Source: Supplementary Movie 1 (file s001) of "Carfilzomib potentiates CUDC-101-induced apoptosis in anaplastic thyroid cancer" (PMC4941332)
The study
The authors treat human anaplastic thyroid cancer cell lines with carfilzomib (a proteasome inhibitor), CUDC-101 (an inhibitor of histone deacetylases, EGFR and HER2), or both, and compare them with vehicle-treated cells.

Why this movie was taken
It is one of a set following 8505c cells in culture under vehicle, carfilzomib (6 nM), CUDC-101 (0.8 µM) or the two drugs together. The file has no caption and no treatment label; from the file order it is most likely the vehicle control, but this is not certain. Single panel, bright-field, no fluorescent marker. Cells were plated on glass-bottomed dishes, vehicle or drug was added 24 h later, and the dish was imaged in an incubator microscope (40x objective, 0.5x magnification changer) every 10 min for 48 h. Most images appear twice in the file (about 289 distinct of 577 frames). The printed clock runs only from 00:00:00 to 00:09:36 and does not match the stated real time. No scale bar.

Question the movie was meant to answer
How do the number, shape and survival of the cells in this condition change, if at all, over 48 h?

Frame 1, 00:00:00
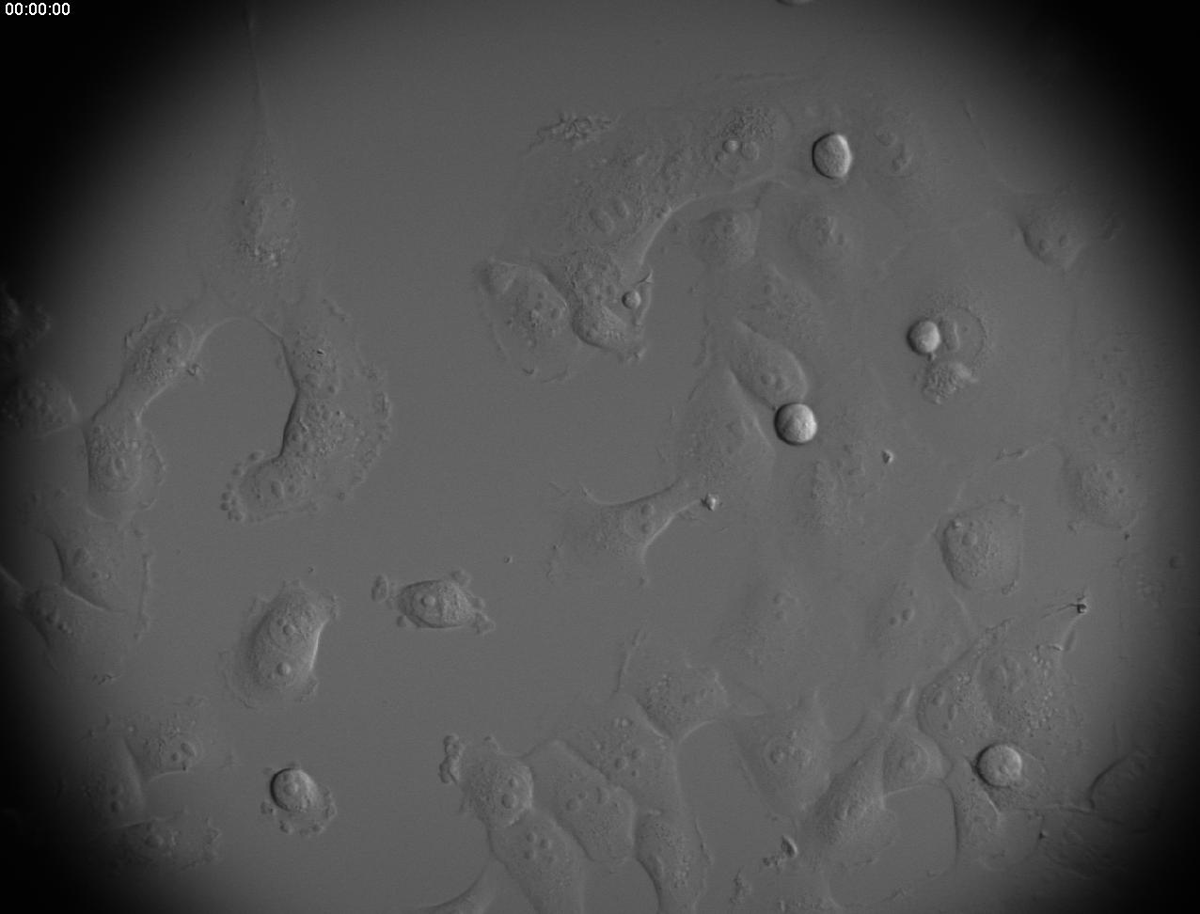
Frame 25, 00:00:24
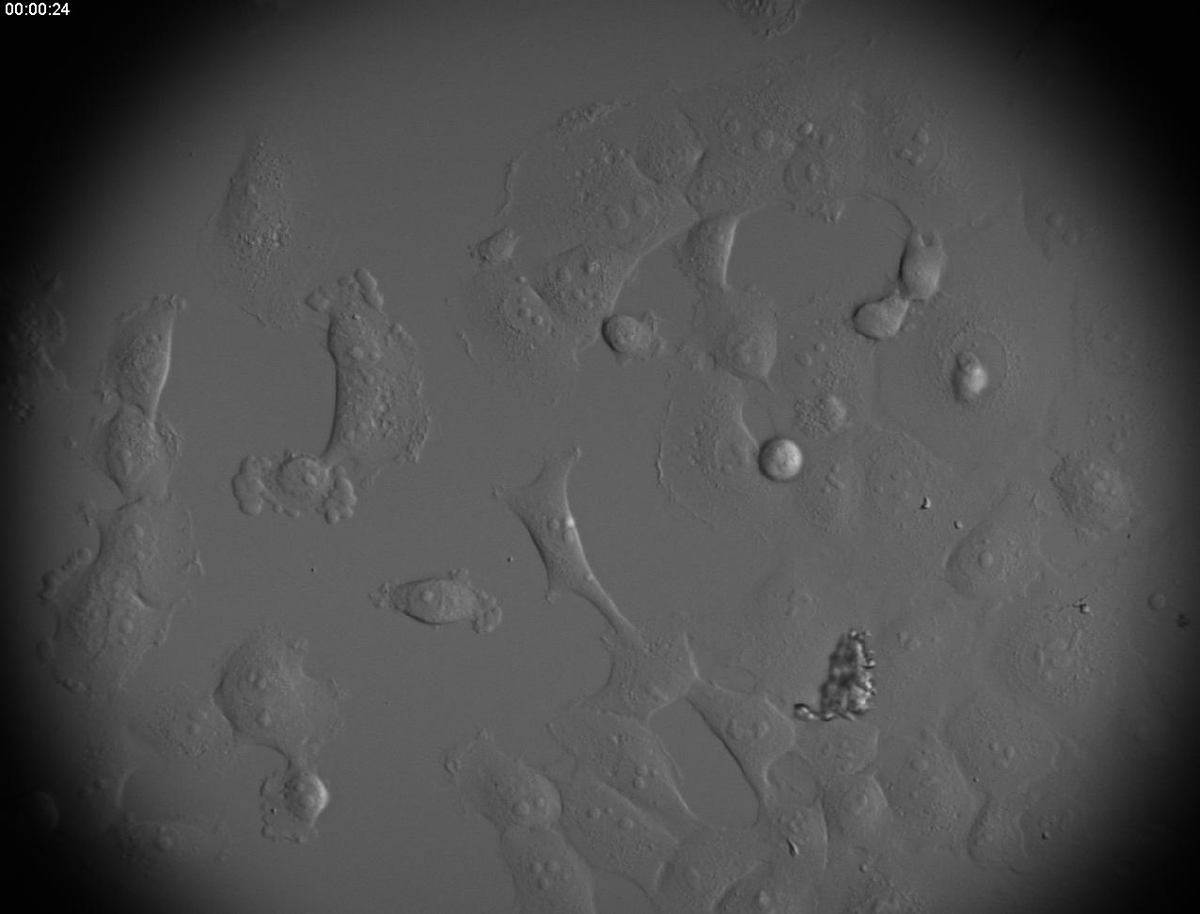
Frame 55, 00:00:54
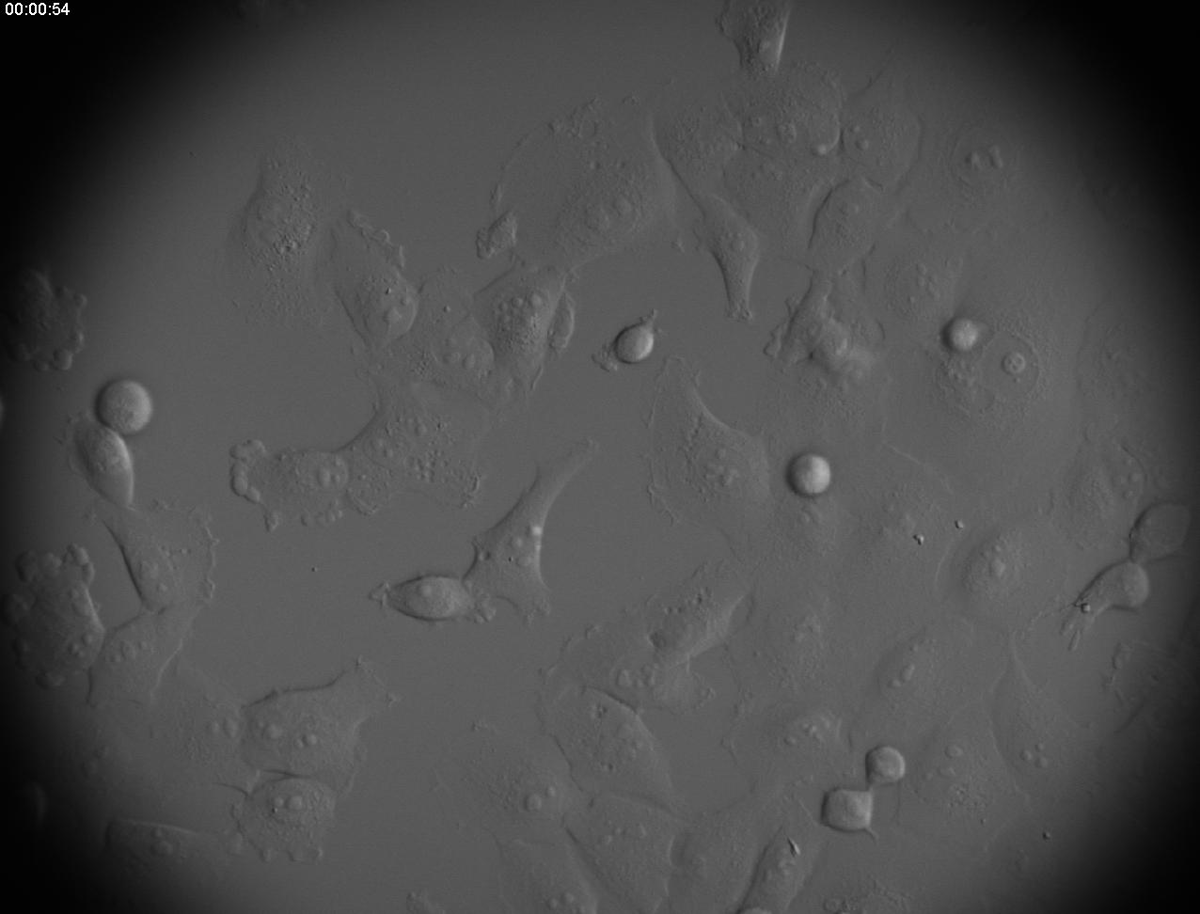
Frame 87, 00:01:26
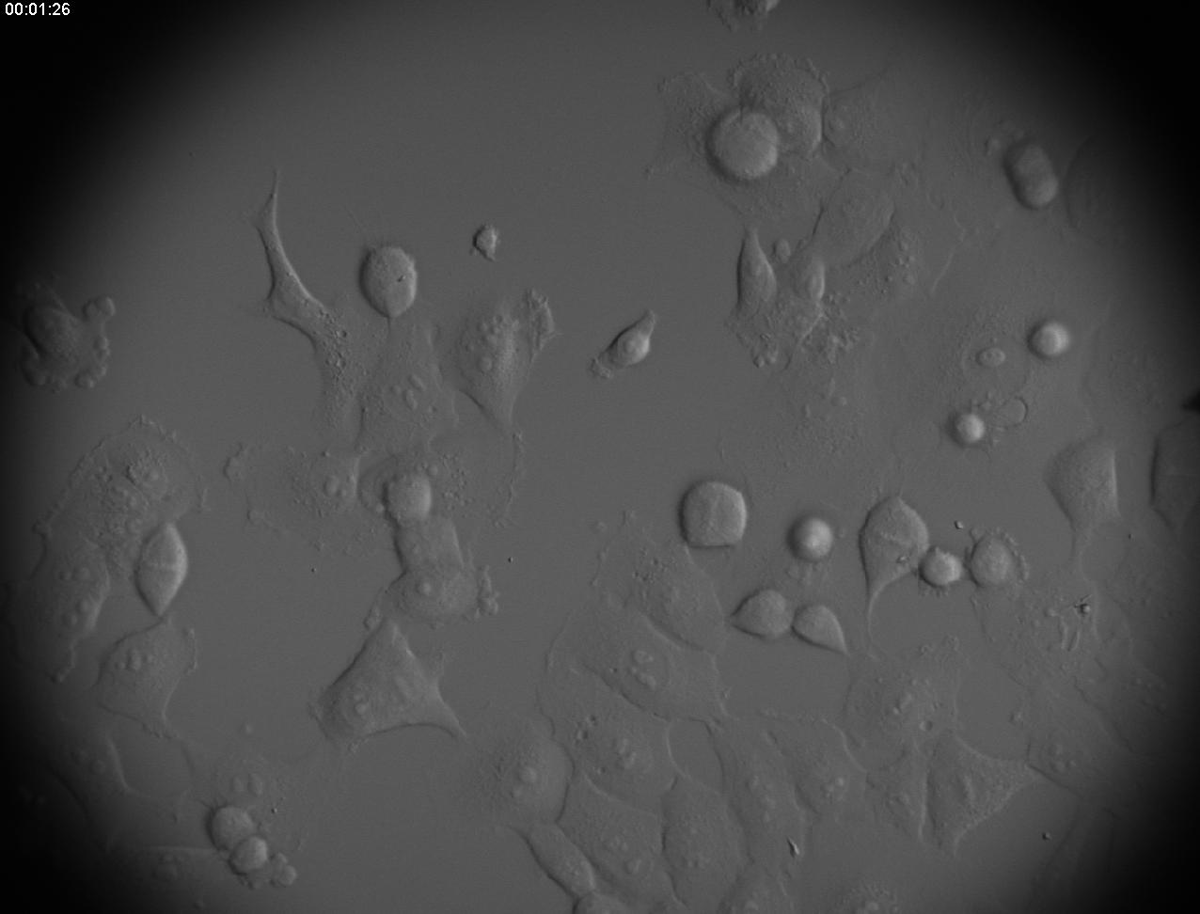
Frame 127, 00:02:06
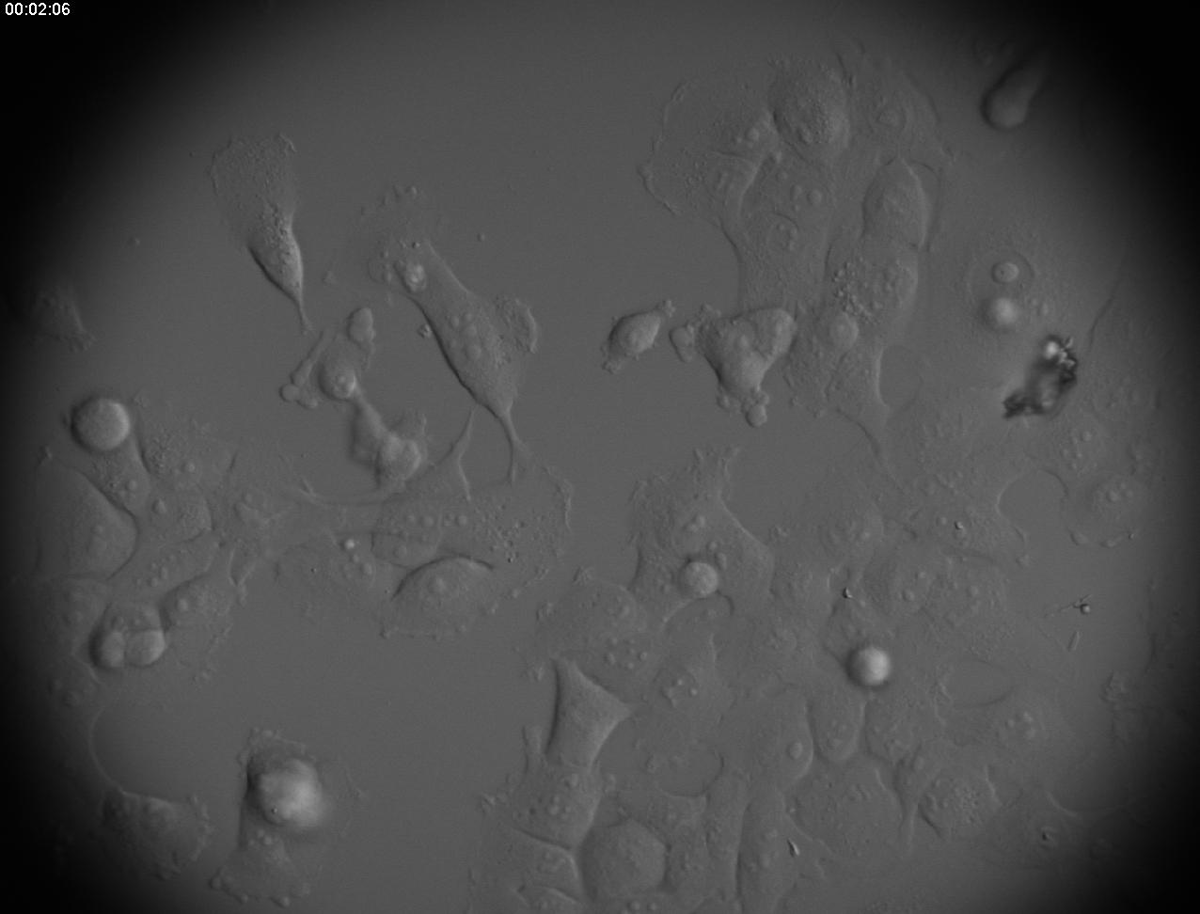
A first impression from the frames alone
Possible cell-in-cell structure precedes a delayed mitosis with failed or very unequal cytokinesis. Seen: from the first frame to about frame 149, a small round refractile body sits on or beside a large circular outline containing a small nodule. The broad cell at this place contracts by about frame 165, still with a bright spot, stays compact for over 4 h, pinches near frame 214, then largely closes and flattens by frame 231. A ringed body with a dense core and a bright companion are visible there to frame 280. The notes treat the small body as surface cargo. Established: in other cancer cells, an internalised cell (entosis) can block the furrow and leave a binucleate host. Inference: the body may be inside the host and may have obstructed division. Alternatives are a giant nucleus with one large nucleolus, a surface-stuck corpse, or a polyploid mitosis unrelated to the body. Bright-field cannot separate inside from on top, and identity through the contraction rests on position.

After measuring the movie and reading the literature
Giant cell's botched division, with no swallowed cell shown
One giant cell in the untreated culture took about 4.5 hours to attempt a division that ended aborted or very lopsided; the supposed swallowed cell beforehand was its own nucleus with a loose bright body probably lying on top, and what made the division go wrong cannot be told from this movie.

What could not be tested comes first. There is no DNA, membrane or lysosome marker and no z-section, so neither the cause of the poor division nor the inside or outside position of any body can be proved. Everything below concerns one focal cell.

The first reader proposed that a swallowed cell jammed a giant cell's furrow. The slow, poor division is real (1 of 1). The swallowed cell seen beforehand is not supported. The circle taken as a possible vacuole encloses one nodule and is ringed by granules; both disappear between frames 158 and 159 as the cell contracts, which is how a nucleus and nucleolus behave on entering mitosis. The bright body beside it is one trackable object, out of the nuclear focal plane, and seems to bulge past the cell edge at 176-177, though the bright rim weakens that measurement.

Frames are distinct and about 5 min apart. Contraction to furrow took about 4.5 h, against roughly 70 and 50-55 min in two neighbours. The furrow at 213-215 gave a large and a small lobe, then a flat sheet without a visible border at 222-228. Aborted and very unequal division remain open.

Two measurements went against my first reading. A neighbour with the same rounded diameter (97-98 px against 98-103) divided cleanly, so size alone does not explain the delay. The cell I had used as a failed division without a body is much smaller (about 66 px) and later shows borders between its nuclei. Two other cells did have long, multi-lobed mitoses with no comparable body attached, and giant cancer cells elsewhere spend 2 to 7 h in mitosis. An internal mitotic fault is therefore still the best explanation, at about 55%, with an internal body at about 20%.

After the reader's window, a neighbour's daughter born at 245-247 overlaps the giant. A rounded outline forms at 291-296 around a dome with two nucleoli, and the content turns granular and shrinks by 380-408. This resembles published uptake of newborn daughters, but an earlier daughter crossed this same giant at about 33-97 and came out, so uptake is only about 45% likely.

The source paper's Figs 1, 2a, 3, 4 and 5 do not report it; Fig 1 merely includes the cell. Other movies gave 0 of 3, from samples only. This is a single, unmarked instance of known behaviour.

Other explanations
1. A body inside the cell obstructed division (about 20%, counting both the bright body and the ringed one). For: a ringed body with a dense core is in the large lobe from 217-218; published precedent; the equal-sized neighbour without a body divided cleanly. Against: the circle that suggested a host vacuole is the nucleus; the bright body seems to protrude. A second small body arrived at about 83 and shrank beside the nucleus by 105-129; it could have been taken in, but is not tracked through rounding. 2. Successful but very unequal division (about 40% as to outcome; can hold with any cause). For: the small lobe is visible to at least 221. Against: no border at 222-228. 3. Tracking error (under 5%): continuous through 150-170. For the later event, 1 of 1 candidate: entosis of a neighbour's daughter (about 45%); crawling over or under without uptake (about 40%), for which an earlier daughter crossing this same giant at about 33-97 and coming out is direct precedent; death of the giant itself or another cell (about 15%). The inner/outer order was not resolvable even frame by frame.

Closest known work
Nearest for what is kept: PMC9957731 (opened, passages), endomitosis in polyploid giant cancer cells lasting 2.0 h in the first round to up to 7 h in the fifth; same long mitosis in giant cells, differs in cell line and in having markers. PMC6076230 (opened, passages), Mackay 2018: engulfed cells interfere with host division, giving multinucleate hosts and tripolar mitosis; this is the mechanism the reader proposed, not shown here. PMC5505699 (opened, passages), Durgan 2017: daughters enter neighbours during or shortly after mitosis and mostly die; hosts more often multinucleate; nearest to the later candidate. PMC9816111 (opened, passages): internalised cells go with longer mitosis, 76 against 55 min, far below 4.5 h. Left as new: only the 8505c instance, and the order in the later candidate (poor division before possible uptake), 1 unproven case.

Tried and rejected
Circle as an entotic vacuole: rejected. Duplicate-frame claim: rejected. 'Size suffices to explain the delay', held in my first version: withdrawn after a check. 'Another large cell failed to divide without a body', held in my first version: withdrawn after checks (smaller cell; borders between its nuclei). Surface position by edge profile: only supportive. Segmentation of rounded cells in a check: failed or included debris; in a check the outlines of the lower-left cell and of ordinary cell B are also wrong and their sizes are not used. s002 candidate at 195-281: blebbing cell with two nucleoli; s002 frame 1 vacuolated round cell: drifts out by frame 9.

